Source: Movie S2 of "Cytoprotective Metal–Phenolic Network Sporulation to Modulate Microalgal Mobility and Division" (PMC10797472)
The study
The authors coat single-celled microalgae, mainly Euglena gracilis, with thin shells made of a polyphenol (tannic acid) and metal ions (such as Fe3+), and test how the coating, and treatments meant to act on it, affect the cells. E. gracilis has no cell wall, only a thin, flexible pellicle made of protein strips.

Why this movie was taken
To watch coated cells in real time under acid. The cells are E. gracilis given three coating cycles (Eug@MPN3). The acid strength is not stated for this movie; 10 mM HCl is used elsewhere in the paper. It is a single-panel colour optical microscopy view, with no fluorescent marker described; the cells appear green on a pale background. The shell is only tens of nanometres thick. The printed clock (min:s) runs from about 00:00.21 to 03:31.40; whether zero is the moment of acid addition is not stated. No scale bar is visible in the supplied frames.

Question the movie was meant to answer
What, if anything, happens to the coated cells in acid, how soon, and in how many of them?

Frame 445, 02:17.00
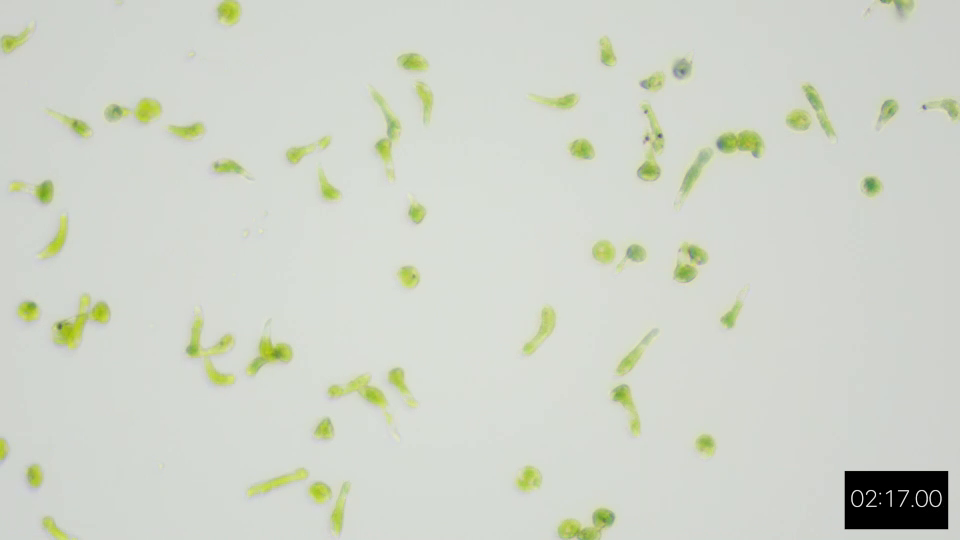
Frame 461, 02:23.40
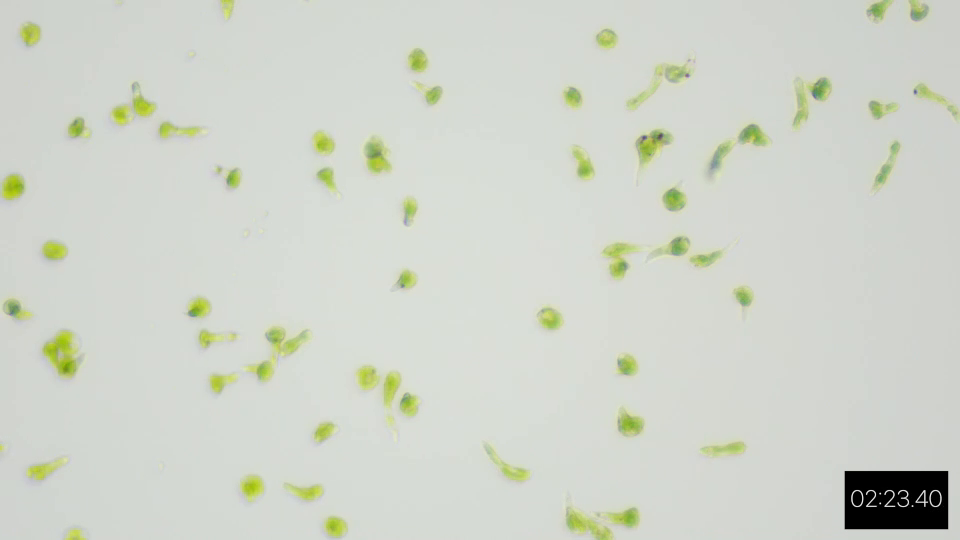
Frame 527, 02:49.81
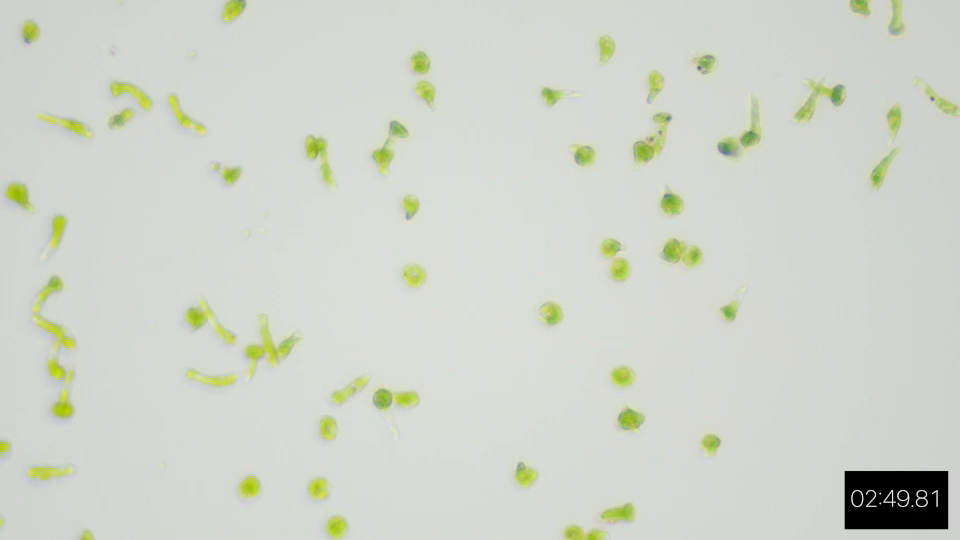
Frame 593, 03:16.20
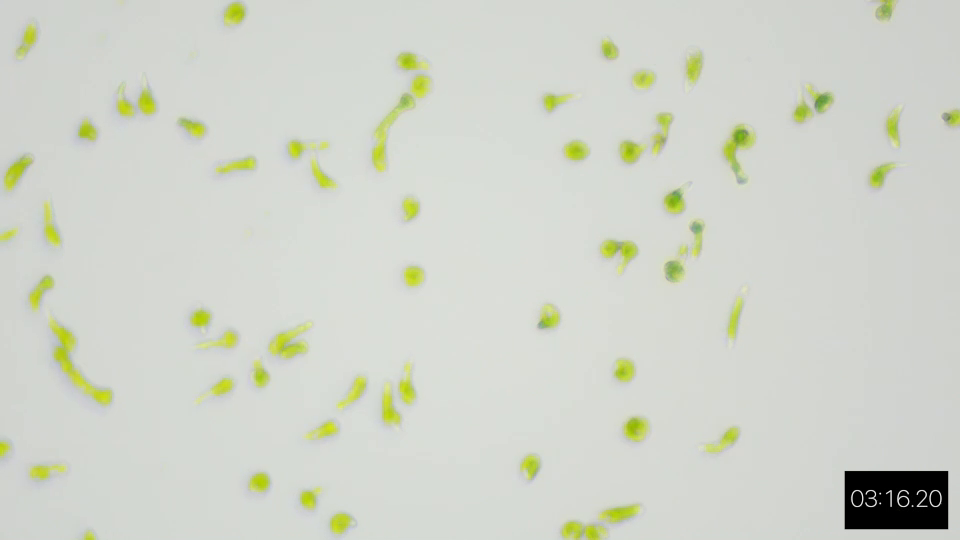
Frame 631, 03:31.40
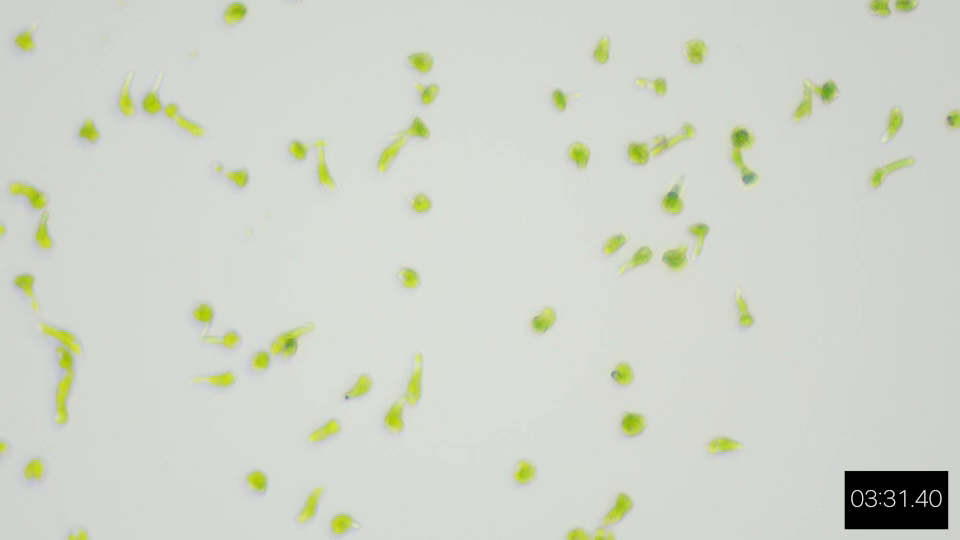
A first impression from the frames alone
Some touching cells seem to cycle in phase although the population does not. In the sampled frames both cells of the right-hand pair are compact at 02:37, elongated at 02:42, round at 02:49, elongated at 02:55, compact with tips at 03:06, elongated at 03:13 and round at 03:19. Earlier, at 01:55 and 02:10, one was round while the other was long, so they may have moved into phase. The upper-left pair also stretches together near 01:37 and 01:55 and shortens together between. Isolated cells show no shared phase. Inference: contact could couple the oscillators, by one cell pulling on its neighbour's pellicle or by a local chemical signal. Two free rhythms with similar periods can also match for a few cycles by chance, and the pair differs again at 03:16 and 03:31.

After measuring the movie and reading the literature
Touching Euglena pulse together; coupling by contact unproven
After acid, about 51 of 62 tracked Euglena cells repeatedly stretch and round up about every 15 seconds, and 4 of 17 touching pairs stayed in step for 72 seconds or more where about 1.3 were expected by chance, an excess too weak, in one movie, to show that touching cells set each other's rhythm.

The tests that would settle this, joining and separating cells or a second movie, are not available, so contact coupling is neither shown nor excluded.

After acid reaches these coated Euglena, 51 of 62 tracked cells go on stretching and rounding up at one period of 12-20 s, median 14.9 s. This resembles ordinary euglenoid shape cycling (inference; a similar cycle is described in PMC6283989). The population as a whole is not synchronised.

The reported matching is visible. The named right-hand pair is round together at about 140, 155, 169, 184 and 199 s and stretches together between, then slips to 51 degrees by 200 s. The upper-left pair matches from about 80 to 140 s and then slips.

The claim that isolated cells share no phase is wrong. The isolated cell to the right, never within 17.8 pixels of one member of the named pair, stayed in phase with it for 94 s; the touching partner managed 72 s. Free cells here have such similar periods that 7.6% of non-touching pairs match for at least 72 s. One pair is not evidence of coupling.

Across pairs there is a modest excess that counts against pure chance. Four of 17 touching pairs have such long stays against 1.3 expected (p 0.035), falling to 3 of 14 (p 0.09) without a pair whose labels swap. In the later half, 5 of 18 are locked in phase against 1.4 expected (p 0.010), and touching cells have closer frequencies than chance (p 0.038). Loosely touching pairs, where outline splitting adds almost nothing, also show a small excess (cosine 0.15, p 0.020; bias 0.03).

Other measurements go the opposite way. Tight outlines of unrelated cells gain 0.11-0.13 of cosine from splitting alone; subtracting that leaves p 0.10 in the later half. The earlier half shows no significant excess (p 0.08), and frequencies are not closer there (p 0.85), although most of these pairs already touched. Constant contact did not hold the upper-left pair in phase. The best-looking convergence, pair 38/39, was largely under way before those cells first touched. Several touching pairs sit far out of phase. Near non-touching pairs show no shared phase, which argues against a common local stimulus. P values are uncorrected, and pairs share cells.

The source text passages, Figures 3 and 4 and Fig. S10 report no cycling or phase, and Movies S1 and S3 cannot test it. Most likely these are similar rhythms meeting by chance, with weak coupling left open.

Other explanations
1. Weak contact coupling, mechanical or local chemical: about 18%. For: every raw excess listed above; phase-pulling slope negative, p 0.027 in a post hoc cleaned set of 14 pairs. Against: same slope p 0.15 in all 17 pairs; cosine p after bias subtraction 0.10 (140-208 s), 0.11 (75-208 s), 0.39 (75-140 s), with one cleaned set at 0.024; no uncorrected excess at 75-140 s (p 0.08) although most pairs already touched; pairs 22-23, 17-18 and 12-13 sit at -161, 118 and 102 deg, which zero-phase coupling does not predict.
2. Shared local stimulus (acid front, flow, light): about 5%. It predicts that near non-touching cells match; their mean cosine is -0.02 to 0.02, p 0.17-0.76 against far pairs. The 35/36 match would fit it only as a single case.
3. Pure segmentation artefact: rejected for the named pair, where both cells are visibly round or long together, and not enough for long stays. It explains roughly half of the later-half cosine excess in tight pairs.
4. Global synchrony from the common acid start: rejected, order parameter at chance.

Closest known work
PMC10797472 (source; passages, figures and supplement opened): same movie; reports elongation, not cycles or phase.
PMC6283989 (EuMoBot; opened, passages read): nearest opened outside paper. Same: euglenoid movement as a cyclic change between spherical and rod shape. Differs: passages read concern single cells and robots, with no comparison of neighbouring cells' phase. What is left as new is only the pairwise phase measurement.
PMC8313529 (search abstract only): cardiac spheroids said to cooperate through mechanical communication. Same idea, different cells.
PMC517946 (search abstract only): two independently beating heart cells brought into contact. Same design as the test needed, different cells.
Nine searches gave no hit on phase coupling between Euglena cells.

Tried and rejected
First tracking run returned no output; windowed version used. Contact defined by median distance (34, 40, 48 px): raw cosine p 0.003-0.12, after bias 0.07-0.50; later-half PLV p 0.010-0.031; later-half in-phase counts p 0.007-0.056. Frequent contact (35% of frames or more, 15 pairs): cosine 0.20, p 0.015, 3 of 15 with stays of 72 s; loose contact 1 of 21. My earlier draft cited 38/39 as convergence under contact; rejected, since most convergence came before the first contact. Limits: one movie; pairs share cells; windows overlap; many statistics, uncorrected p values; label swaps in tight clusters; contact fraction itself depends on shape; band-pass filtering smooths phase; composites use only 15 isolated cells.

